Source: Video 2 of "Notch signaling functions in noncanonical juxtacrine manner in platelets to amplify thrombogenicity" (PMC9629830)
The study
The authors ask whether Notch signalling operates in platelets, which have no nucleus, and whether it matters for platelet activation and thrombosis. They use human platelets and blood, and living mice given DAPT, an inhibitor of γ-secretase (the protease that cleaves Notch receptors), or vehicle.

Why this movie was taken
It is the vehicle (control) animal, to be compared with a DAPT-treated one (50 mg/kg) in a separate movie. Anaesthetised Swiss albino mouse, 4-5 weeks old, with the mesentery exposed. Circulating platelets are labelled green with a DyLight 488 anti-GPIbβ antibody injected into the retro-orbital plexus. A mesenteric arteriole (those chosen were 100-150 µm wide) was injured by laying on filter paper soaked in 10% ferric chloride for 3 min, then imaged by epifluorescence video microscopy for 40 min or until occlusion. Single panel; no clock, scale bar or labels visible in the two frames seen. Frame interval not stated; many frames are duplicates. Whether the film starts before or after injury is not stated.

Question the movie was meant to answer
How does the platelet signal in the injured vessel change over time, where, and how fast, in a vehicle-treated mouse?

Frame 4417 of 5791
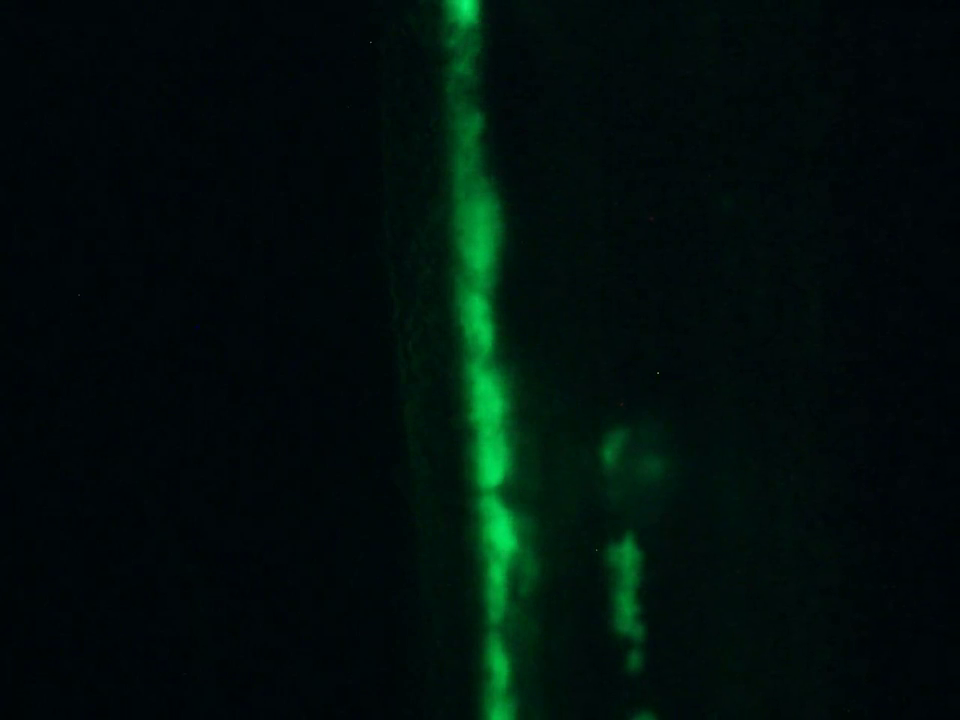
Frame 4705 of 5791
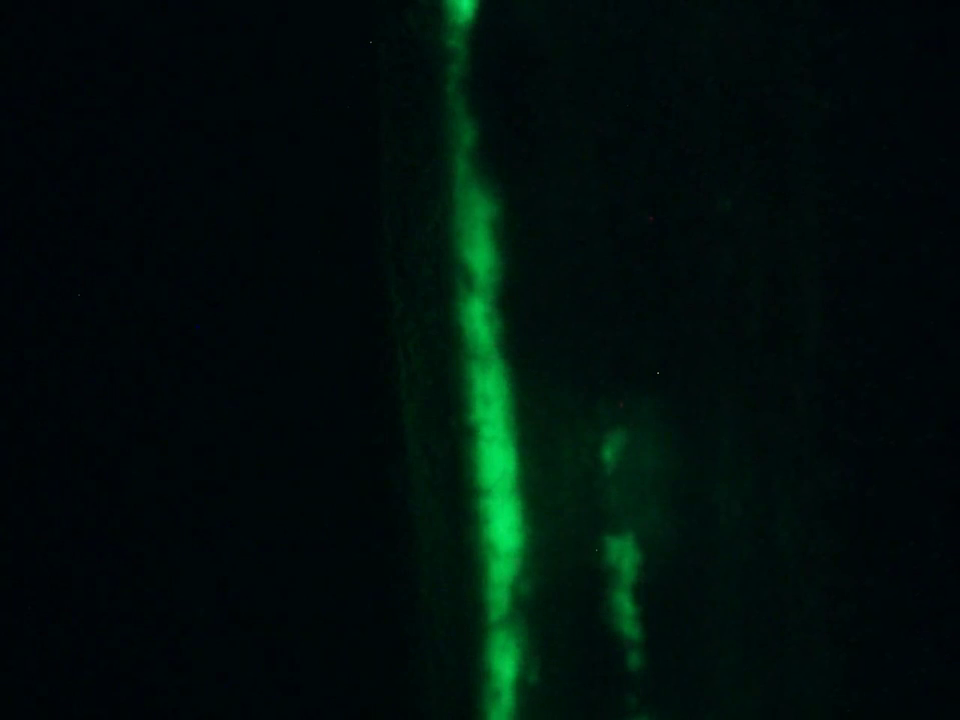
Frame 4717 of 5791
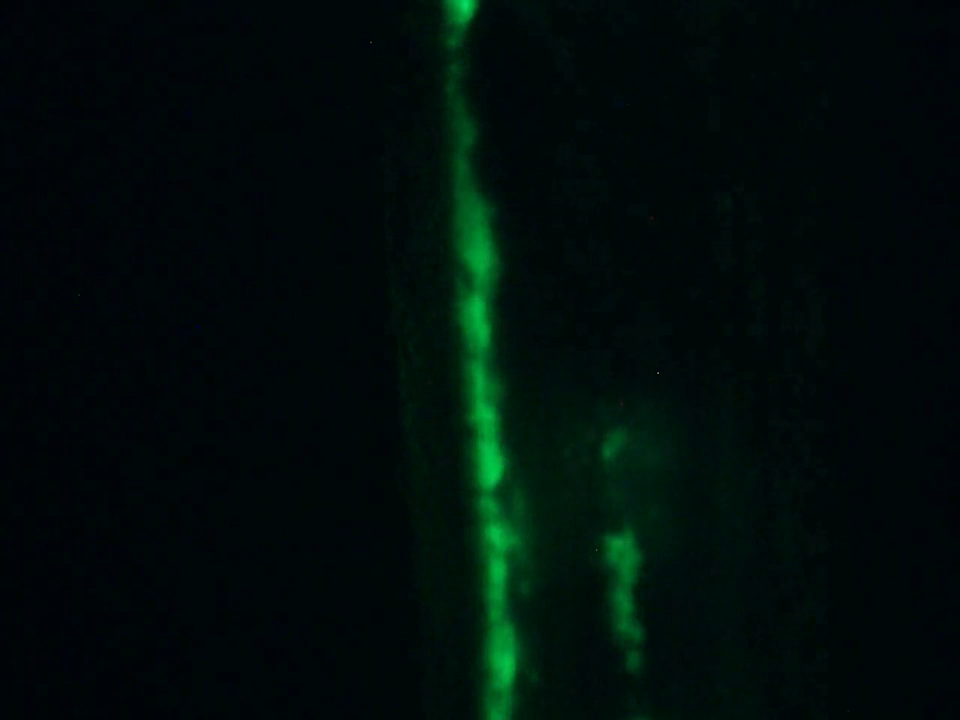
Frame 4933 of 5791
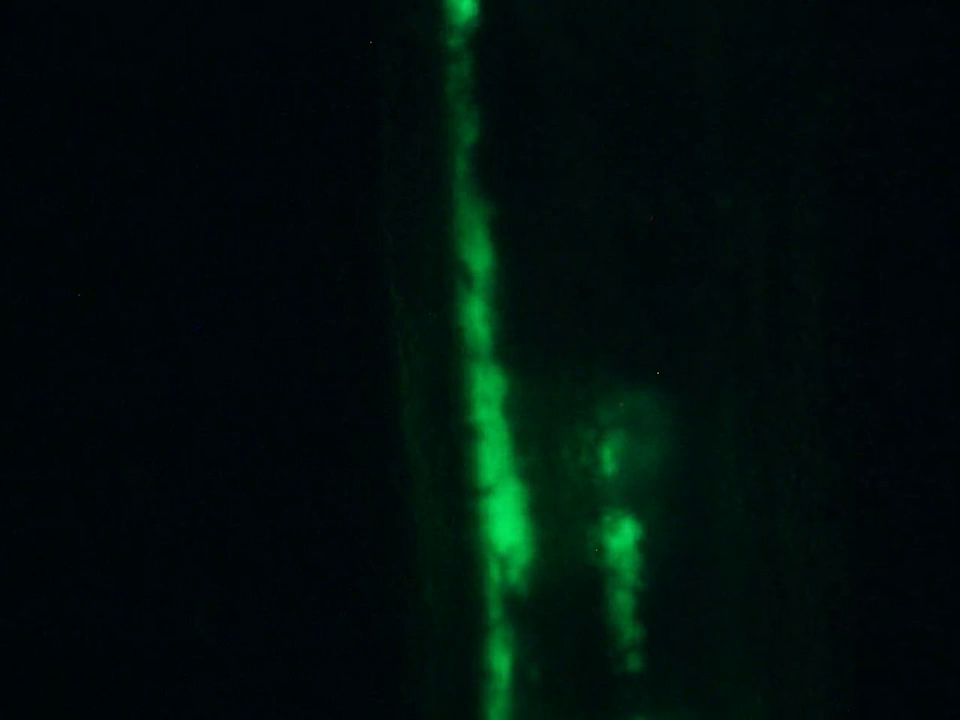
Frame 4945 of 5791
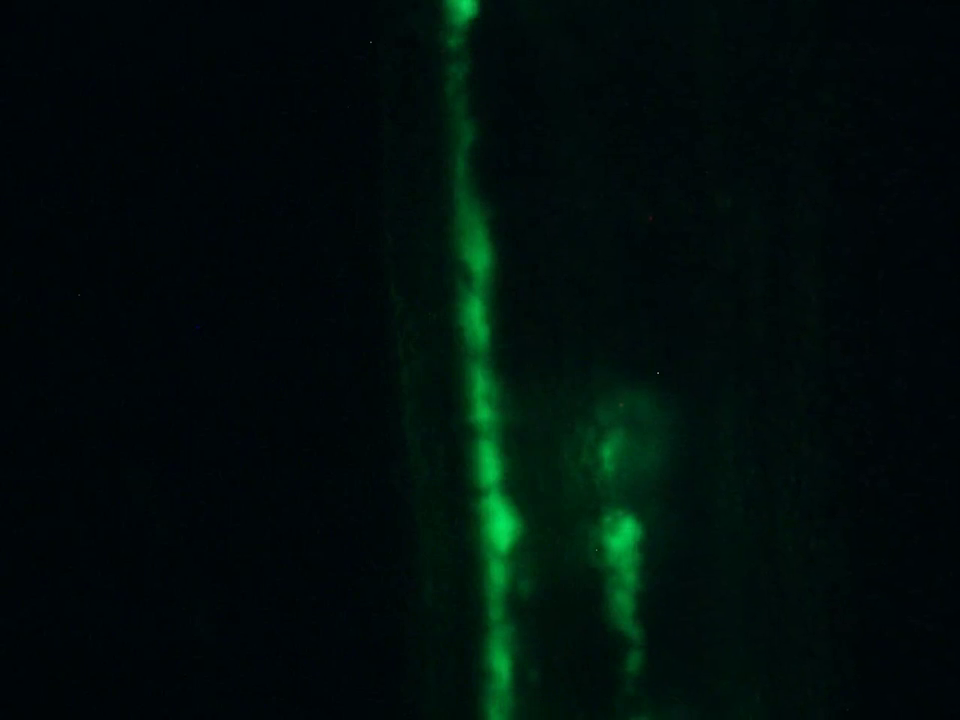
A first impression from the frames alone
Slow filling and abrupt shedding recur at nearly regular intervals, like a relaxation oscillator. Seen, with timings from the notes: sharp losses fall near 4101, 4511, 4711, 4941, 5121, 5331, 5521 and 5721. Later intervals are about 180-230 frames, and the first gap (about 410) is close to two intervals, so one weak or missed cycle is possible. Filling takes most of a cycle and loss only a few frames. The second row does not jump, which argues against skipped time. Earlier (2881-3613) the upper lobes swelled and slimmed about every 120 frames, so the interval may be local. Inference: steady platelet supply builds a weak cap until drag or protrusion exceeds bond strength. Alternatively, rhythmic vasomotion may set the pace by changing shear.

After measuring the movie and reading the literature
Clot edge refills and breaks off rhythmically
In one injured mouse arteriole, the same stretch of a wall clot refilled with platelets and lost its inner edge nine times at fairly even intervals, each roughly a minute and a half by our estimate.

What cannot be settled comes first: this is one vehicle-treated mouse with no flow signal or timestamps, so the cause of the rhythm is untested, and the only other movie, from a DAPT mouse, does not show it (0 of 1).

What is seen is clear. Late in the film, one stretch of the platelet ridge lining the arteriole slowly thickens toward the lumen and then loses its inner edge. A lumen-edge strip records nine losses of 30-55%, including all eight the first reader listed and the one suspected missing. In raw frames the cap disappears within about ten to twenty file frames while the platelet row across the vessel keeps its shape. Two of the nine losses were already under way before the step.

The eight intervals average 202 frames. Their coefficient of variation is 0.08 when dated by eye and 0.14-0.21 with automatic lists. No one of 3000 simulated random-shedding traces matched the autocorrelation peak. The rhythm is local and strongest at the end, with 3 of 12 bands above the null after frame 4700. Recording joins lie outside the window, and small encoding steps match some sheds but not others. Matching the paper's timed stills by eye suggests about 95-100 s per cycle.

Correcting for a stage movement shows that an earlier 120-130-frame rhythm came from an overlapping stretch of the same ridge, although only 1 of 7 shared bands passes in both periods. A fixed clock is therefore unlikely.

The favoured explanation, at about even odds, is a loosely held cap that builds on a firm base and embolises. Several measurements do not fit a simple size threshold. The cap often plateaus before loss, loss size does not predict the next interval, the lower flank keeps thinning after 8 of 9 sheds, and the opposite row is weakly in phase. A slow change in flow or platelet supply from outside the field could pace the sheds. Scattered light could explain part of the shared signal, since the far side of the ridge also dims at each shed. No near-wall movement is resolved.

The paper measures onset, early growth and occlusion and does not report shedding. Periodic platelet build-up and embolisation is long known as cyclic flow reductions in stenosed arteries, and repeated detachment has been counted in mouse arteries. What is added is an imaged cap with measured intervals in one arteriole: a new case of a known kind.

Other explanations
1) A slow rhythm in flow or platelet supply from outside the field paces the sheds: about 33%. For: flank and opposite row move with the cap; period changed from about 125 to 200 frames. Against: upper bands do not pass the null; after a shed the opposite row falls in only 5 of 9 cases and rises in 4; signal on the far side of the ridge drops in all 9 sheds (4-20%), so scattered light may cause part of the in-phase link.

2) Random shedding with a refractory refill, made to look regular by choosing the best segment: about 12%. For: nine events, one animal, CV up to 0.21 with an automatic list, null not corrected for bands. Against: surrogate tests.

3) Local vasomotion: about 3%. The near wall line is flat in the kymograph. The wall-side ridge edge varies by <0.4 half-resolution px but does correlate with the cap in the middle band (r=0.73; 0.03 higher up), as brightness-dependent thresholding would also give. The far wall is too faint to measure (SD 3-6 px).

4) Artefact: about 2%. Background steps of 1-2 grey levels, probably encoder refreshes, fall near sheds at 4081, 4291, 4511, 5331 and 5521, but none is listed at 4711, 4941, 5121 or 5721, and steps at 3881, 4471, 5241 and 5611 have no listed shed. Large joins or jumps (about 241, 671, 1651, 2881, 3621-3691) lie outside the window.

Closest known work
Nearest: PMC3096575 (opened), Folts model in dog coronary artery: platelet thrombi 'periodically form at the site of stenosis, and embolize distally', seen as cyclic flow reductions. Same: repeated platelet build-up and release. Different: large stenosed artery, flow probe. Left as new here: direct imaging of one cap on a wall thrombus in a FeCl3-injured mouse arteriole, with measured interval regularity.

PMC5576334 (opened): mouse carotid; loosely packed thrombi detach repeatedly in integrin β3 mutants (about 7 per 10 min), none in most wild types; counts, no regularity.

PMC2853564 (opened): P2Y12 block increases emboli; counts only.

PMC5344406 (opened): FeCl3 mesenteric model, embolisation compared, no rhythm in the passages read.

PMC7653917 (opened): embolisation noted by eye.

PMC10771506 (abstract opening only): clots grow, deform and embolise; modelling.

Older arteriole embolisation studies were not reachable here, so absence of a prior report is not shown.

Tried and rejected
First detector (robust-SD threshold on the ridge sum) found only two sheds because the cycling inflated its noise estimate; replaced by a fractional-drop rule. Pan registration failed once on a library argument, then worked. Frame duplication or joins as the cause: rejected. Missed cycle at about 4300: rejected, the shed is there. The 120-frame rhythm as a wholly different place: rejected, but overlap is partial (1 of 7 shared bands passes in both windows). Second row as an unaffected control: only partly right; its 20-frame step is 0.6-8.7% in 8 of 9 sheds and 14% at 4291, and it is modulated in phase. Size-threshold law: not supported (r=0.02, n=7).

